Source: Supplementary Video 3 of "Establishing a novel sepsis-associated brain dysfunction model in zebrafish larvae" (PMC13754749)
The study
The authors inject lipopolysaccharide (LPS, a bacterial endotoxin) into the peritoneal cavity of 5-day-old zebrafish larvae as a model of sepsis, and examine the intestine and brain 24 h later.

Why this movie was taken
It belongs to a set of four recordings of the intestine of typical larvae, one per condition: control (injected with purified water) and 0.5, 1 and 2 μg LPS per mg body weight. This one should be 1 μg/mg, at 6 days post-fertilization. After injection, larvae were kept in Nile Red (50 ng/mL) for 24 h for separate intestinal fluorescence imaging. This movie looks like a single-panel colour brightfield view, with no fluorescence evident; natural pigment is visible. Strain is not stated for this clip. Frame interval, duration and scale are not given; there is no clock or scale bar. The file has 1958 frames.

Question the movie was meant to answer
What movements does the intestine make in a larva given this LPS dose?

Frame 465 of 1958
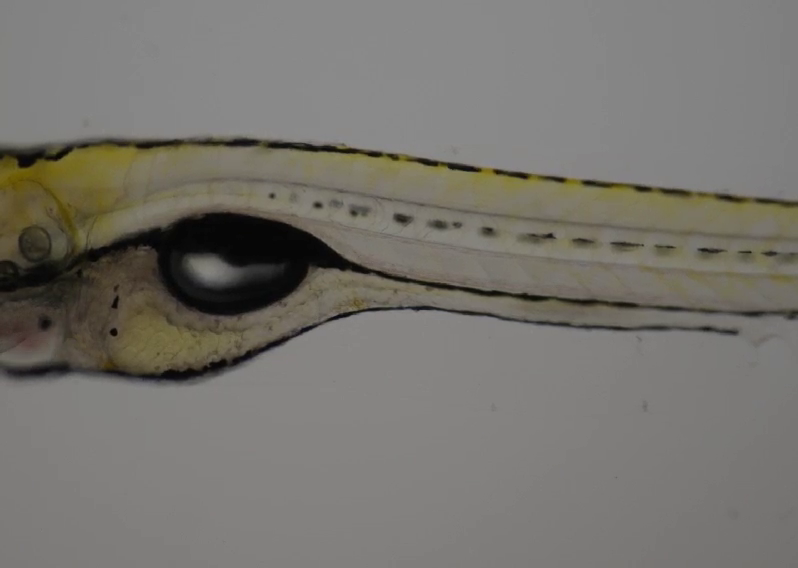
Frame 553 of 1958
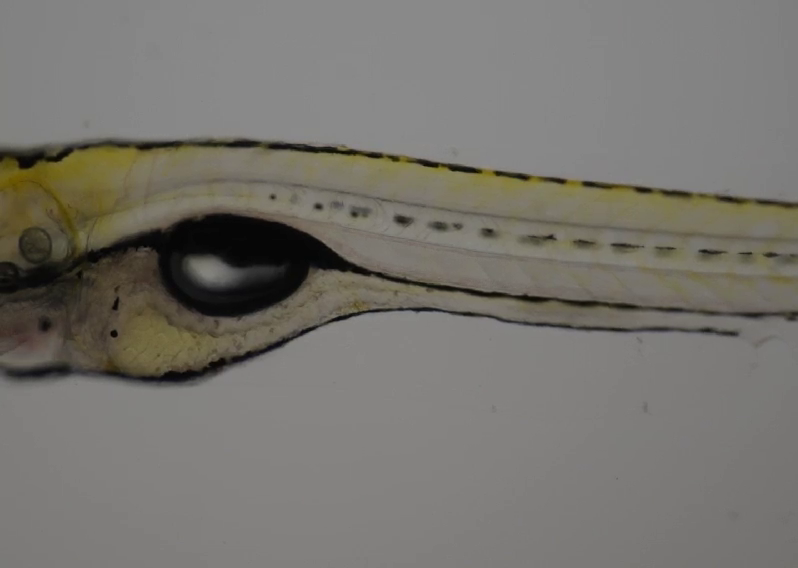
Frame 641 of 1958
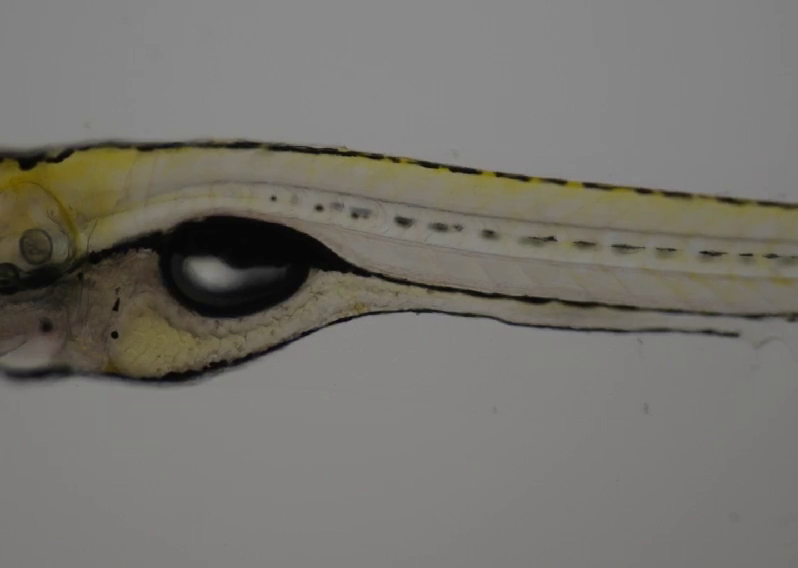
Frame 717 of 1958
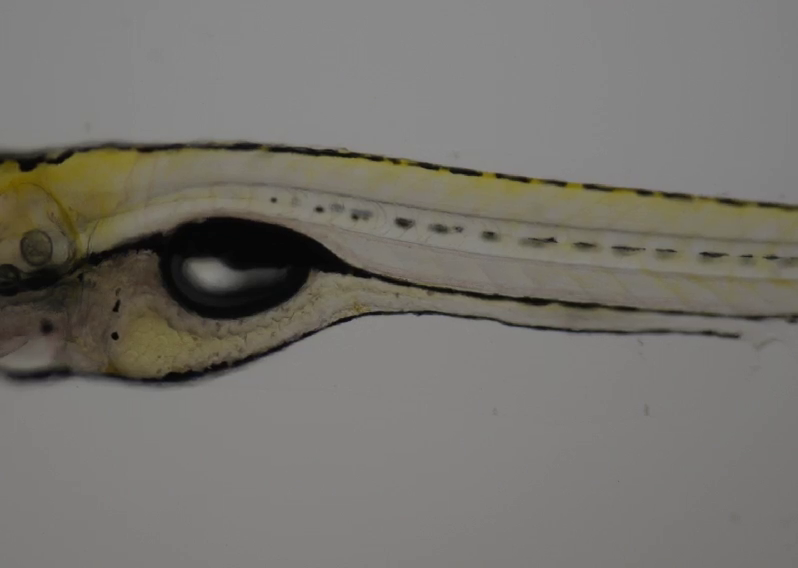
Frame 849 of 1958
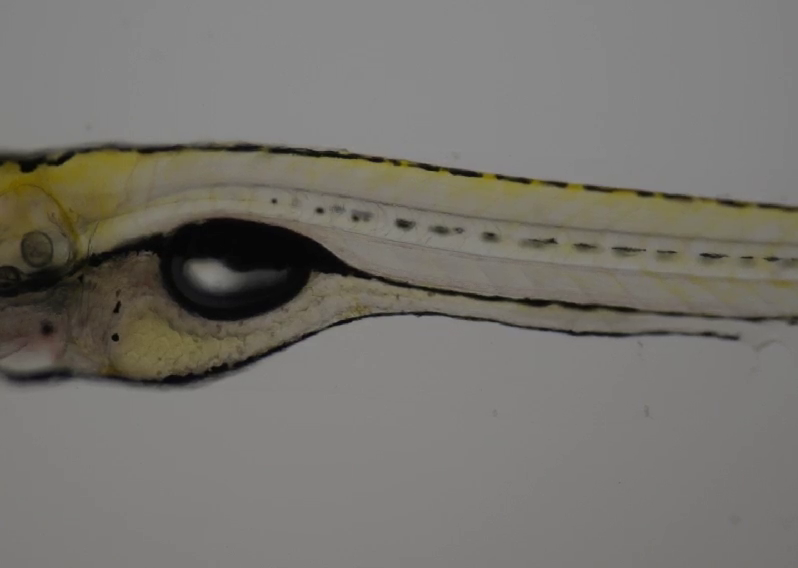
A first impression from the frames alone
Bulb gathering drops in a step when the ventward bulge appears, not by gradual fading. Frames: the notes' shifts of the yellowish material, as a share of swim bladder length, are about 16% (12+4) for wave 1, 16% (9+7) for wave 2, 7% for wave 3, and only a few percent afterwards. The drop falls between waves 2 and 3, just as the first outward bulge becomes established in the mid-intestine. The bulb is quietest around 1513-1609, when the second bulge is largest. Established knowledge: in other vertebrates, distension of one gut segment can inhibit another through enteric or extrinsic reflexes. Inference: distal distension may inhibit the larval bulb, which would explain a step better than muscle fatigue. This is one larva with about two bulges, and chance, incomplete refill or a small change of view remain possible.

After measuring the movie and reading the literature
Gut-bulb waves fade; bulge inhibition not shown
In one endotoxin-treated zebrafish larva the backward-running waves of the front gut shrink to about a quarter or less of their size as the gut further back bulges, but one larva cannot show a cause, a gradual fade fits at least as well as a step, and only one of three other larvae clearly shows the same inverse relation.

Two limits come first. No distension or nerve block was applied, so cause cannot be tested, and each condition has one larva.

The bulb under the swim bladder makes slow waves that run headward and gather yellowish material. Behind it, bulges travel tailward along the mid-intestine. Both are plain in registered kymographs and match the pattern already described in larvae (PMC11611181).

In this larva the bulb waves do weaken: wall swings fall from about 5 to about 1 px, against noise of 0.06 px. Whether they fall in a step is undecided. Two of three thresholds on the yellow edge put the main drop between gatherings 2 and 3 (13.6, 11.8, 5.2, 5.8 px at one), as the reader said; the third puts it earlier (9.4, 5.1, 3.0, 3.2 px). On wall swings the step has the smaller residual at 3 of 5 positions, but once its extra parameter is charged a fade is preferred at 5 of 5, on only 7-8 points each. The bulge rises by about frame 581, yet gathering 2, ending near 705, is near full size at two thresholds. Waves did not recover when the bulge sagged near 1250.

Of three sister movies, one (2 ug/mg) clearly shows the inverse relation, as a bulge leaving while waves grow. The control has 4.1 px waves with a 2.6 px bulge, though that bulge sits just behind the bulb and its strictly distal bulges do go with weaker waves (rho -0.59). The 0.5 ug/mg larva's waves halve while its bulge stays small. After detrending, all four larvae correlate negatively and the true pairing ranks lowest of 24 shuffles. This is post hoc but counts for a weak coupling.

Bulb filling is a simpler companion: it follows wave size in three of four larvae and drops here before the bulge. But it fails in the 0.5 ug/mg larva, nearly vanishes in the control on detrending, and passes the same shuffle test no better than the bulge does. Filling, transfer of content, distension and coincident drift therefore remain unseparated; ordinary drift with some effect of filling is my preferred inference, at about 50%.

The source text read says only that peristalsis was enhanced; its figures could not be opened. Bolus studies report excitation, not inhibition, on the oral side. The fade is seen in one larva; inhibition is not shown.

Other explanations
1. Distal distension inhibits the bulb (first reader), about 12%. For: raw r -0.90 (main) and -0.85 (Video4); detrended r negative in 4 of 4 larvae (-0.36, -0.30, -0.63, -0.40), true pairing lowest of 24, post hoc. Against: gathering 2 near full size at two of three thresholds during bulge growth; no recovery when the bulge sagged; Video1 and Video2 raw r -0.17 and +0.49; no lag showing the bulge first. No test of cause.

2. Volume transfer, bulb emptying into mid-gut so both vary inversely by mechanics, about 18% as sole cause. For: bulb and mid-gut area r -0.66 (main), -0.93 (Video4), -0.73 (Video2). Against: +0.41 in Video1 (so 3 of 4); much bulb loss precedes the bulge; transfer of material was not seen directly.

3. Coincident trends (chance, anaesthesia, light, mounting), about 18%. For: swing against time rho -0.80 exceeds swing against bulge -0.69 in the main movie; mismatched larvae give |r| up to 0.93. Against: Video4 and Video1 envelopes rise over time, so no shared rundown. Mounting and anaesthesia of these clips are not stated in the passages read.

4. Imaging artefact, under 2%: signal is many times noise, view stable; 100-frame spikes look like video key frames.

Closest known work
Nearest: PMC11611181 (opened, passages). Kymographs at 7 dpf show predominantly retrograde waves in the anterior intestine and only anterograde waves in the mid-intestine. Same: both movements seen here. Differs: passages read report no amplitude link between segments. Left as new: only a description of amplitude changing over minutes beside a bulge, in one larva per condition.

PMC8821699 (opened, passages): Ca2+ imaging in larvae; strong events start oral to the bolus with descending and ascending waves, plus a weaker regular rhythm with or without bolus. Oral excitation does not favour oral inhibition, though it concerns the gut next to the bolus.

PMC3997013 (opened, passages): rabbit distal colon; distension evokes oral contraction and anal relaxation. Opposite local sign; mammalian and isolated.

PMC11602112 (opened, passages): bulb contraction frequency at 5 dpf; not amplitude coupling.

PMC6357389 (opened, passages): bulb and upper-intestine motility and transit; not amplitude coupling.

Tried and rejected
Optical-flow axial velocity: too weak for clean per-wave amplitudes. Yellow edge in Video4: little yellow bulb content, unusable. First registration call failed, rerun. View or focus change rejected. Bulge leading the waves: not seen in lag curve. Circular-shift nulls near 0 for main and Video4 given little weight, because near-monotonic trends in mismatched larvae reach |r|=0.93. Filling as a clear winner over bulge: rejected, since the same permutation test gives both first rank. Figure views refused.

